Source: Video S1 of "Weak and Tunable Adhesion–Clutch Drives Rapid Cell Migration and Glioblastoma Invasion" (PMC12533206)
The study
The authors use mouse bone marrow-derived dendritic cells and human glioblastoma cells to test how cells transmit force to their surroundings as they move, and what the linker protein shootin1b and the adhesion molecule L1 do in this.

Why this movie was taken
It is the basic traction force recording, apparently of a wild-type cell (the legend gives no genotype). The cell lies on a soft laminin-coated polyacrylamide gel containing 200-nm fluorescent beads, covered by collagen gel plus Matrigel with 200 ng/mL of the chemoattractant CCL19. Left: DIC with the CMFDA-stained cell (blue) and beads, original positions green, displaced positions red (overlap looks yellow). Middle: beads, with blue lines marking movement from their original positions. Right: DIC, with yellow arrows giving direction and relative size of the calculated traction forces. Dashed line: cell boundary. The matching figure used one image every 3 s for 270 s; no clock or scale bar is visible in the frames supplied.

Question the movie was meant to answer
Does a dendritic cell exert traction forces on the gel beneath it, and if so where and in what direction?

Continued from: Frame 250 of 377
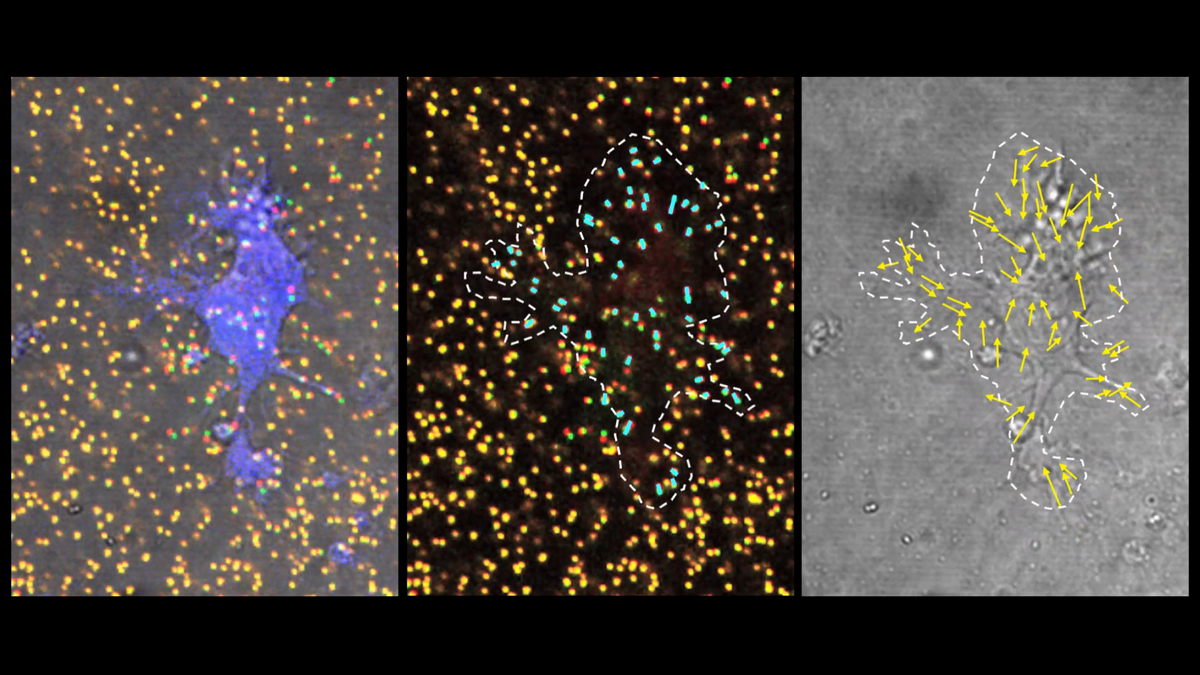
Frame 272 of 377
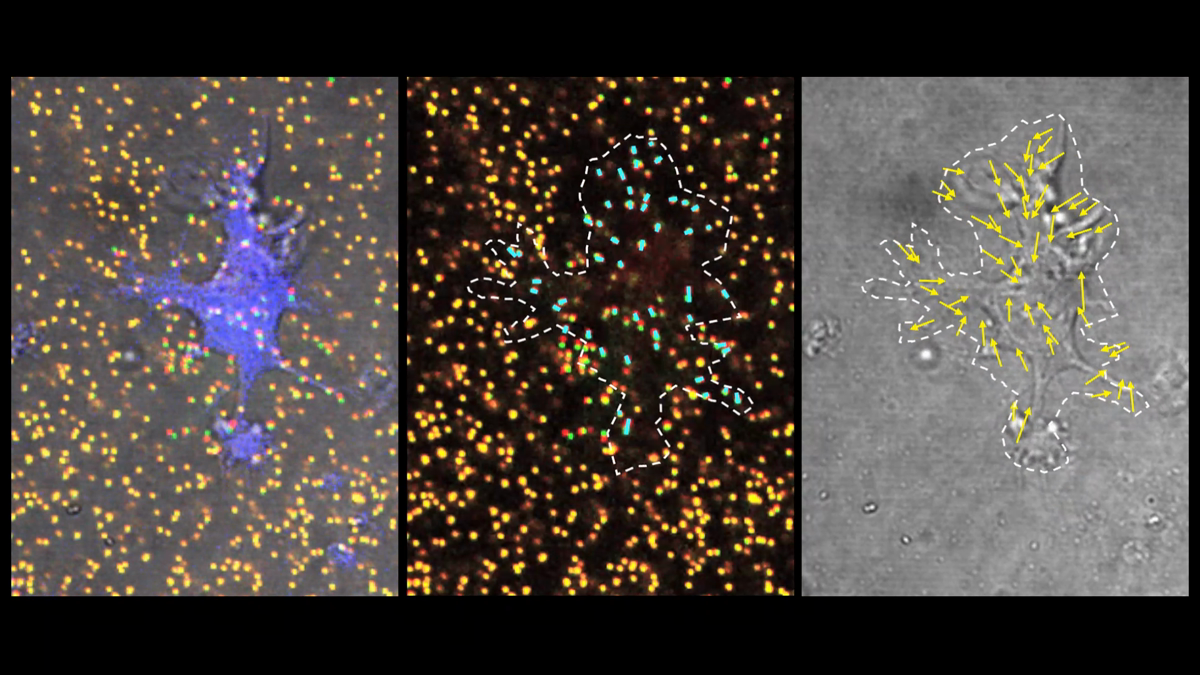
The dendritic cell completes most of its lower release while re-spreading its upper front as thin, folded membrane. The foot rounds up and draws toward the body in steps. The last arrows at its tip point toward the body until late in the interval, then vanish; beads left behind look nearly relaxed, supporting adhesion release. One long arrow remains at the stalk's base, with displaced beads beside it, so unloading is incomplete.

At the front, dye-poor folds arc out along the outer flank, then along the upper-left margin as a spike extends at the tip. CMFDA-rich cytoplasm stays in a narrow core, so these are probably thin actin veils or ruffles, partly lifted off the gel. Inward arrows nonetheless line the outer flank and appear at the new upper-left margin, pointing toward the lobe's core: some of this front is gripping again. The left and upper side processes still pull mostly inward, but the lower one now bends the gel obliquely forward, and beneath the body all clear pulls point toward the lobe. The rear half is thus loaded toward the front. The body's lower edge creeps forward only a little, perhaps slowed by the remaining attachments.

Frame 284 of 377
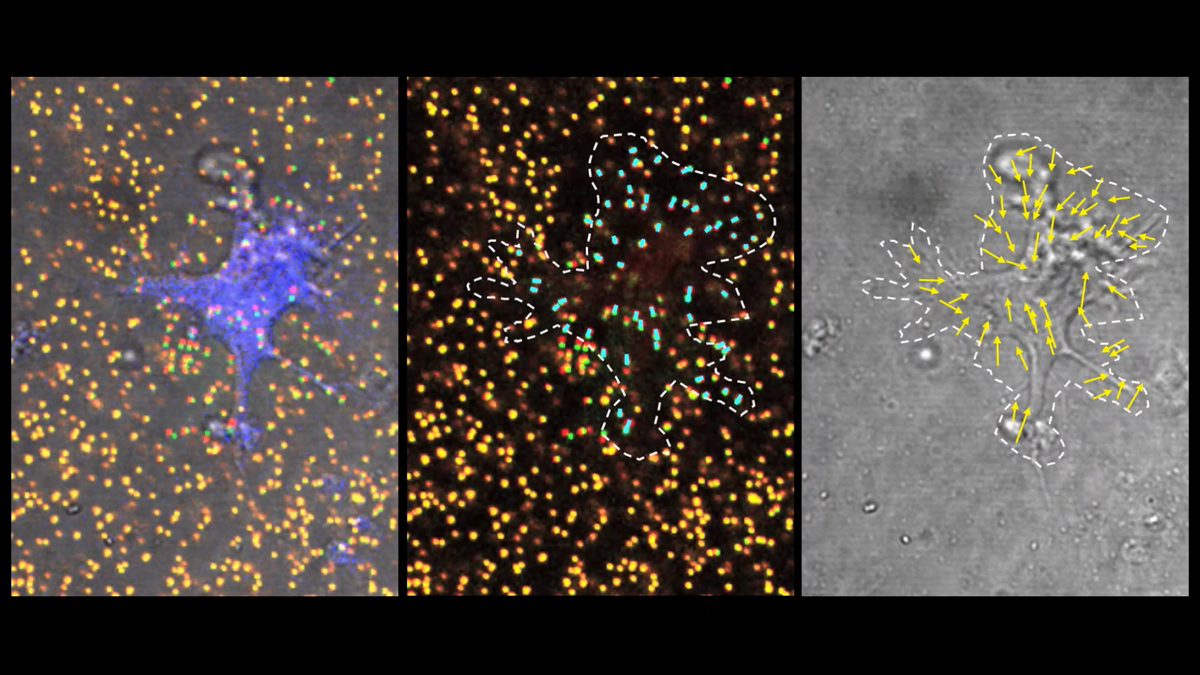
The dendritic cell is turning its front, moving its protrusive activity from the upper tip to the outer shoulder. The upper-left veil withdraws first, taking its new arrows with it, so the grip reported there was brief or only marginal. The dye-filled core of the upper process then shortens, leaving a rounded, dye-poor refractile lobe at its tip, perhaps a curling veil or a bleb. Meanwhile the shoulder spreads progressively into a sheet with fine spikes, probably actin bundles, and CMFDA-labelled cytoplasm follows into it.

Inward arrows accompany this spread and form a row pointing back toward the body, as expected if new clutches load there, although the enlarged boundary also scores more beads. Beneath the body, beads already scored are pulled further toward the front, by about a quarter on average, and beads just outside the left flank are drawn the same way. Pulls from front and rear now meet at a dense, wrinkled band at the lobe's base, probably where the contracting network gathers. The foot shrinks and loses dye, with a fine strand trailing behind like a retraction fibre, yet the long arrow at the stalk's base persists, so the rear is still partly anchored. A few arrows vanish from the left side processes.

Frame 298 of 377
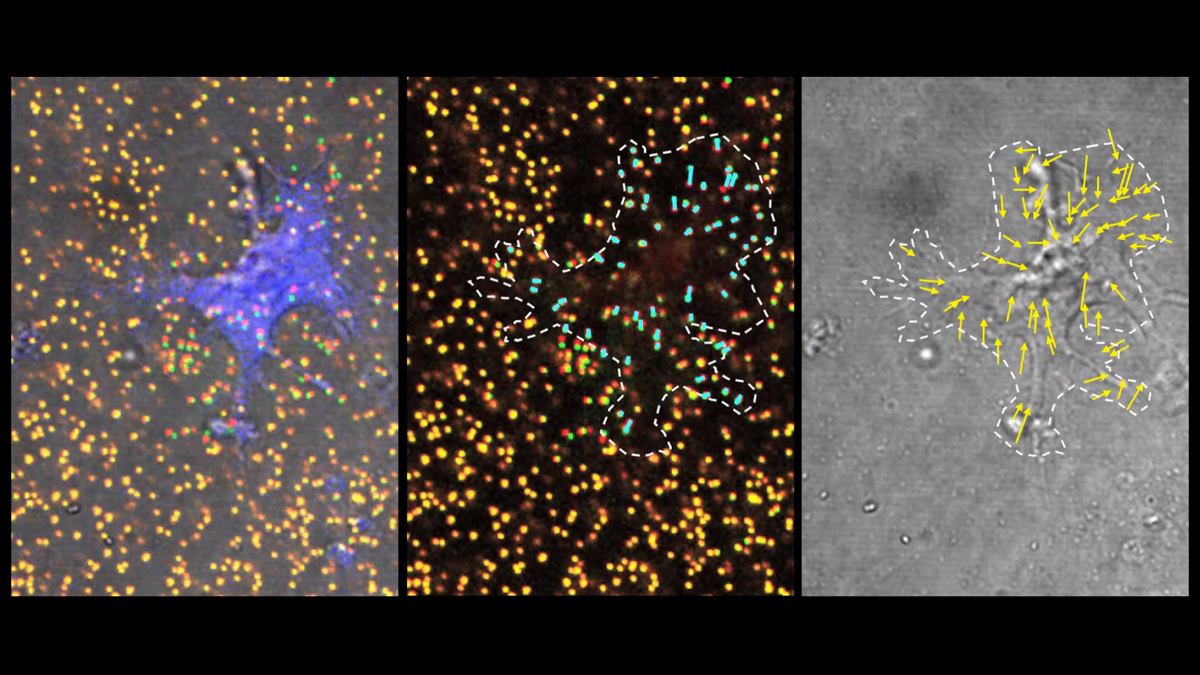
The dendritic cell commits to its shoulder as the new front, rebuilding a broad lobe there while the old tip collapses. The sheet extends steadily upward and outward, and CMFDA-labelled cytoplasm fills it. The rounded lobe at the old tip narrows into a refractile, dye-poor strand, so it was probably a curling veil rather than a growing process.

Traction rises with the new front. Inward arrows multiply and several lengthen, pointing back toward the body. Beads beneath the lobe also separate more clearly from their original positions, so the increase is not just newly enclosed beads. This fits clutches engaging actin flow under fresh lamella, though neither is visible.

Late on, a thin folded veil spreads down the outer flank toward the lower side process with few arrows, again suggesting protrusion ahead of grip. The foot, its long arrow and the left-side pulls persist. Cytoplasm is redistributing forward, but the rear remains anchored.

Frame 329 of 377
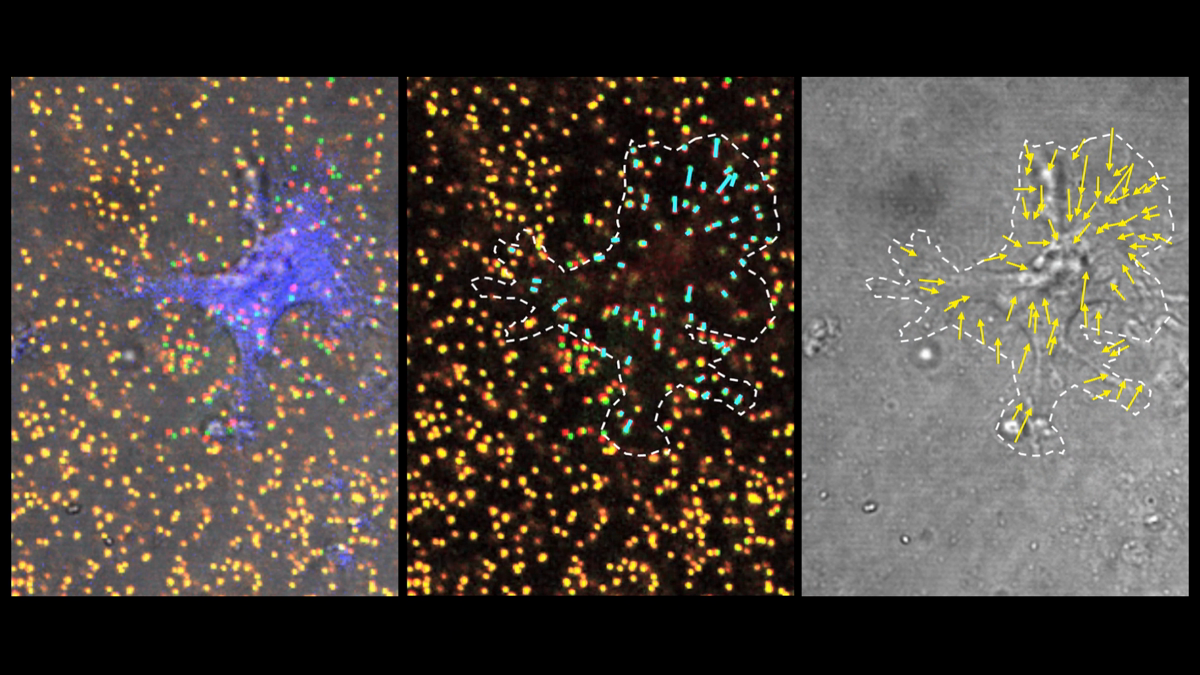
The dendritic cell strengthens its grip at the shoulder front and abandons more of the old tip, all early in the interval. Inward arrows at the top of the lobe lengthen, and beads there separate further from their original positions. Beads beneath the body are also drawn further toward the front. This is a genuine rise in load at both ends, probably from clutches engaging actin flow beneath the spread lamella while the rear contracts forward. The CMFDA signal thins toward the lobe's top margin, so the strongest pull comes from flat, cytoplasm-poor membrane. The upper-left margin withdraws and loses several arrows, while fringed, dye-containing sheet extends down the outer flank, still with few arrows.

The foot loses most of its dye, leaving a refractile remnant, yet its long arrow persists, so the rear is not free.

After this brief change, shape, bead positions and arrows all repeat exactly. That is most likely a held final image, not stable traction. By then the centre of the dye-filled body has moved about one original body length toward the upper front since the first image, and its lower edge about two thirds of that. This is real, if short, displacement, although the foot still trails attached and spreading contributes to the shift.

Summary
A dendritic cell moves by extending actin-driven protrusions and gripping its surroundings. Actin flow and myosin contraction then load the gel through adhesions; flow, myosin and clutch are inferred here, not seen. Times are frame numbers, since no clock is shown. If the distinct images between 156 and 303 are the 270 s series, one frame is about 1.8 s.

At frame 112 the branched cell already pulls weakly inward from several protrusions; that image is held until 156. From 172 to 225 the cell spreads an upper lobe and a lower lamella, and opposed inward tractions strengthen in both. Over the same time the body draws in its lower flank and thins its stalk. From about 234 to 256 the lower foot releases and displaced beads there relax. From 272 to 298 the old tip collapses and the outer shoulder becomes the front, with traction rising there until about 303. The image is then held through 329.

Each interval moves the body only a little, but the steps add up: its centre shifts about one original body length toward the upper front, and its lower edge about two thirds of that. The rear remains partly anchored.

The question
Yes: this cell exerts traction on the gel beneath it, mainly at spreading protrusions, pointing inward toward the body. Frames 112 and 172 show weak, mostly inward pulls, 225 shows strong opposed pulls from the front and lower lamella, and 329 shows strong pulls in the shoulder lobe. Directions beneath the body are mixed early and point toward the front from 239, so front and rear pulls come to meet at the lobe's base. Displacement at the foot's tip falls to about a third between 225 and 250, which supports a cell-generated force.

The movie answers clearly for this cell, but only partly for dendritic cells in general. Arrows are restricted to the traced boundary, vertical forces are not shown, and neither shootin1b nor L1 is tested here. A companion movie shows this same cell, labelled wild type, beside a shootin1b-knockout cell that stays compact and clearly displaces far fewer beads. Another shows displaced beads beneath an EGFP control cell and few beneath one expressing shootin1-DN. Both fit a role for shootin1b, from single examples.

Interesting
1. Beads outside the withdrawn left flank become more displaced after the boundary leaves them, turning toward the front (225–303). Incomplete gel recovery cannot explain a rise; strain spreading from the contracting body, or unseen membrane, could. A few beads beside the stalk instead keep nearly constant displacements in unrelated directions, so those may reflect unrecovered gel or beads that shifted. The rise is fairly certain, its cause is not. Image a membrane label, then detach the cell and check which beads return.

2. Grip does not always trail protrusion. At the shoulder, beads move after the edge passes, by about 8 frames (272–303), as if clutches engage after spreading. At the upper lobe and lower lamella (156–232) beads move on average as, or slightly before, the edge arrives. Strain spreading ahead of the edge could hide a delay there, so I am only moderately sure the fronts differ. Map traction without a boundary mask while imaging actin, shootin1b and L1.

3. The cell resolves competing fronts by releasing the lower one, then moves its front to the shoulder. Tension or competition for actin regulators may select the winner, or local CCL19 or matrix differences may guide it. The sequence is clear, the cause speculative. Cut the stalk by laser, locally activate Rac, or compare uniform with graded CCL19.

